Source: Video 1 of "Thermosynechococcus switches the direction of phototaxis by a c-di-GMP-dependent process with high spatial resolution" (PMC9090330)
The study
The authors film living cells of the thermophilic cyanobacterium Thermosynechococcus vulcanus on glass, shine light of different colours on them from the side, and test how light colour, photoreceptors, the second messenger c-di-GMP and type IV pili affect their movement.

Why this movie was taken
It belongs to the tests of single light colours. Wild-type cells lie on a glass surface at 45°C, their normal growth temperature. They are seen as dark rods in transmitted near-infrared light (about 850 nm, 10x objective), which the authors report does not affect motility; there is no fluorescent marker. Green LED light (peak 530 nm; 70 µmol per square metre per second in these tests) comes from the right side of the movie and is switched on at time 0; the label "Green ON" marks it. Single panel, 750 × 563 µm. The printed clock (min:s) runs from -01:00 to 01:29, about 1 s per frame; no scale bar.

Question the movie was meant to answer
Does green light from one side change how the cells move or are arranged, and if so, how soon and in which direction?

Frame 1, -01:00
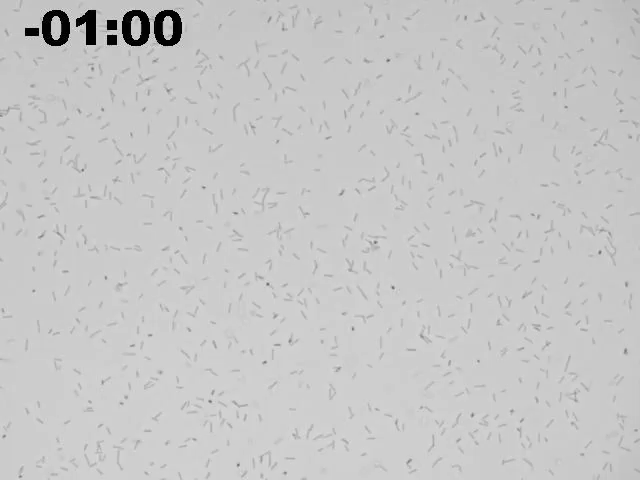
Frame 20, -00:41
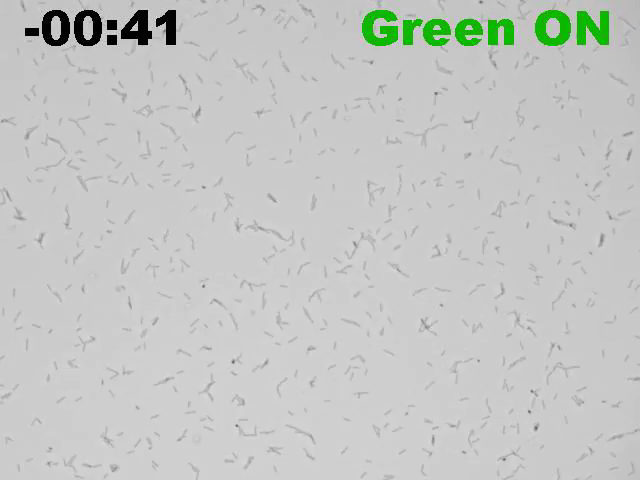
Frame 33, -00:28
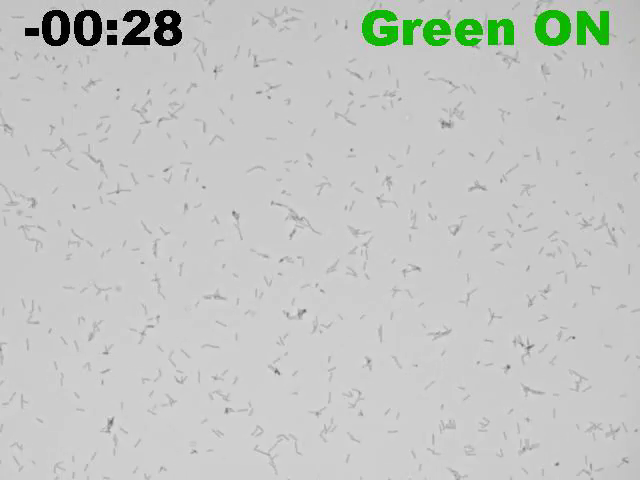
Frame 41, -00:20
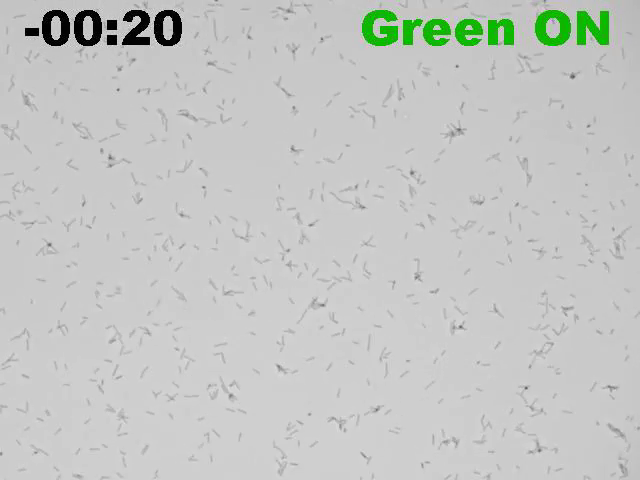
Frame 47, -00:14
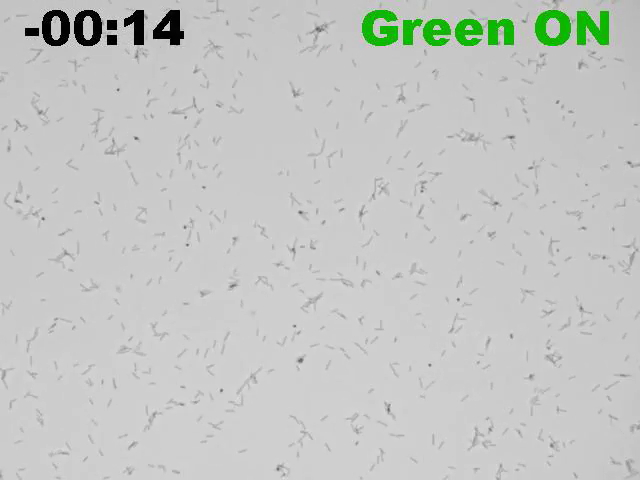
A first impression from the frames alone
Cells clump within a few frames of the Green ON label, before any lamp-ward drift. Seen: the field is mostly separate rods through frame 13. By frames 20-22 the same region holds chains, stars and tangles with emptier glass between them. Earlier measurement: separate cells fell from about 600 to 350 within four frames of the label, while lamp-ward bias appeared only six to eight frames after it. Inference: green light first triggers a non-directional change in pilus number, retraction or grip, and directional bias comes later. Known: green light lowers c-di-GMP in this species, which should oppose aggregation, so the usual c-di-GMP explanation does not fit easily. About 600 cells in a 750 x 563 µm field leaves roughly 700 µm² each. Whether random 3 µm steps plus sticking can produce such fast clumping, or whether pili must reel neighbours in, is open.

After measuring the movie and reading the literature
Green light briefly clumps cells before steering them
In all four dark-to-green switches examined, wild-type cells took larger, mostly undirected steps and joined into chains and stars within about 10-25 seconds, before most of the drift toward the lamp, and the clumping then undid itself only in part.

The clumping is real and repeats. At 4 of 4 dark-to-green switches in three wild-type movies, separate objects fall 19-39% within about 20-25 s. In Video 1 the count is flat at 697 (sd 10), then drops from 685 to 428 in six frames. It is absent in the single ΔpilB movie, and image brightness and registration are steady.

What was not tested: pili, adhesion and c-di-GMP are not visible here, and no overhead-light or pair-approach test was run. The cause is inference.

Video 1's clock needs correcting: its caption and a matching movie indicate 4 s per frame, which also gives the paper's speed. Clumping thus takes about 24 s, inside the paper's reported 30 s delay before directed movement.

Isolated cells also step farther within 2-4 frames, in 4 of 4 onsets, while mean lampward motion is near zero in three and marginal in one. Bias is clear by 6-10 frames in three; in Video 1 it is clear only later. At Video 5's second onset it already appears at 20-30 s. So most, but not all, of the clumping precedes clear drift.

Several results narrow the claim. Rebound is partial, and in Video 1 small and later lost. Blue light in one movie gives a weaker early fall and larger steps too, so green specificity is not shown. Dark end-on cells disappear at green onset but also at light-off, so that is not a special onset event. At 25°C there is no burst.

Could random steps plus sticking do it? Yes. From the real masks, crawlers that pass through each other never reach the observed low in 4 of 4 onsets, though narrowly in one. Crawlers that stick do reach it, even at the pre-light step, and overshoot if sticking is perfect. So stronger holding on contact is needed; faster steps are seen but not proven necessary. The steepest falls slightly exceed the sticky model, and gradual pulling by pili was not modelled, so short-range reeling-in remains possible.

The paper reports fast microcolonies under blue, red and green+blue light, and the delay under green, but none of the text and figures examined (1, 2, 2-S1 to S3, 3, 5, 6) shows this early green response. In Synechocystis, speed is known to fall when green is removed and recover when it returns. I judge this a reproducible new case of a known kind: light-triggered clumping that needs the pilus motor.

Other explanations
1. Pili reel in near neighbours. For: falls slightly steeper than sticky crawling in 4 of 4; pili move at about 2 µm/s. Against: not needed for the size of the clumping. Capture at 2.3 µm overshoots in 3 of 3 simulated onsets, but that model merges instantly, so gradual pulling was NOT tested. About 20% as main cause.
2. Faster crawling alone, stickiness unchanged. Against: no-stick floor above the observed minimum in 4 of 4, though narrowly (531 vs 491) at one. About 8%.
3. Upright cells falling flat bring neighbours into contact. For: dots vanish in the same frames. Against: about 45 dots vs 255 objects lost in Video 1; dots also vanish at light-off while objects increase. About 5% as main cause; may contribute.
4. c-di-GMP aggregation as in blue. Against: c-di-GMP is lowest in green after 30 min (Fig. 3C). For: blue gives a similar first half minute; a brief transient is untested. The shared early response could instead be general to light onset.
5. Focus, stage or splice artefact. Under 2%: a check steady, 4 of 4 onsets, 0 of 1 ΔpilB.

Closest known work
Nearest: PMC9090330 (source, opened). Same cells; rapid microcolonies under blue, red and green+blue, and a 30 s delay before green-directed movement. Left as new: the clumping and step rise at green-only onset, their timing before most drift, and partial rebound.
PMC5340875 (Chau 2017, passages opened): in Synechocystis green and red mainly change bias not speed; speed drops about 40% when green is removed and recovers when it returns, within a 100 s window. A light-dependent speed change is therefore known; no onset clumping in those passages.
PMC4758948 (passages opened): Synechocystis turns toward light within about 1 min.
PMC5736714 (passages opened): pilus links drive aggregation in a colony model.
PMC5871770 (abstract only): light-colour-dependent c-di-GMP aggregation in T. vulcanus.

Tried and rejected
Focus, stage or splice artefact. Clock at face value. The first sticky simulation had a grouping bug; rerun in checks. Correlation-peak width as a motility measure: inflated by clump size. A check returned nothing. My earlier statements that the clumping mostly undoes itself, that dot loss is onset-specific and that long-range capture is excluded did not survive this check. Step sizes drop unmatched jumps above 14 px and may include mislinks. Tracked pre-light steps in ΔpilB are few (n=89), because dense cells were rarely isolated.

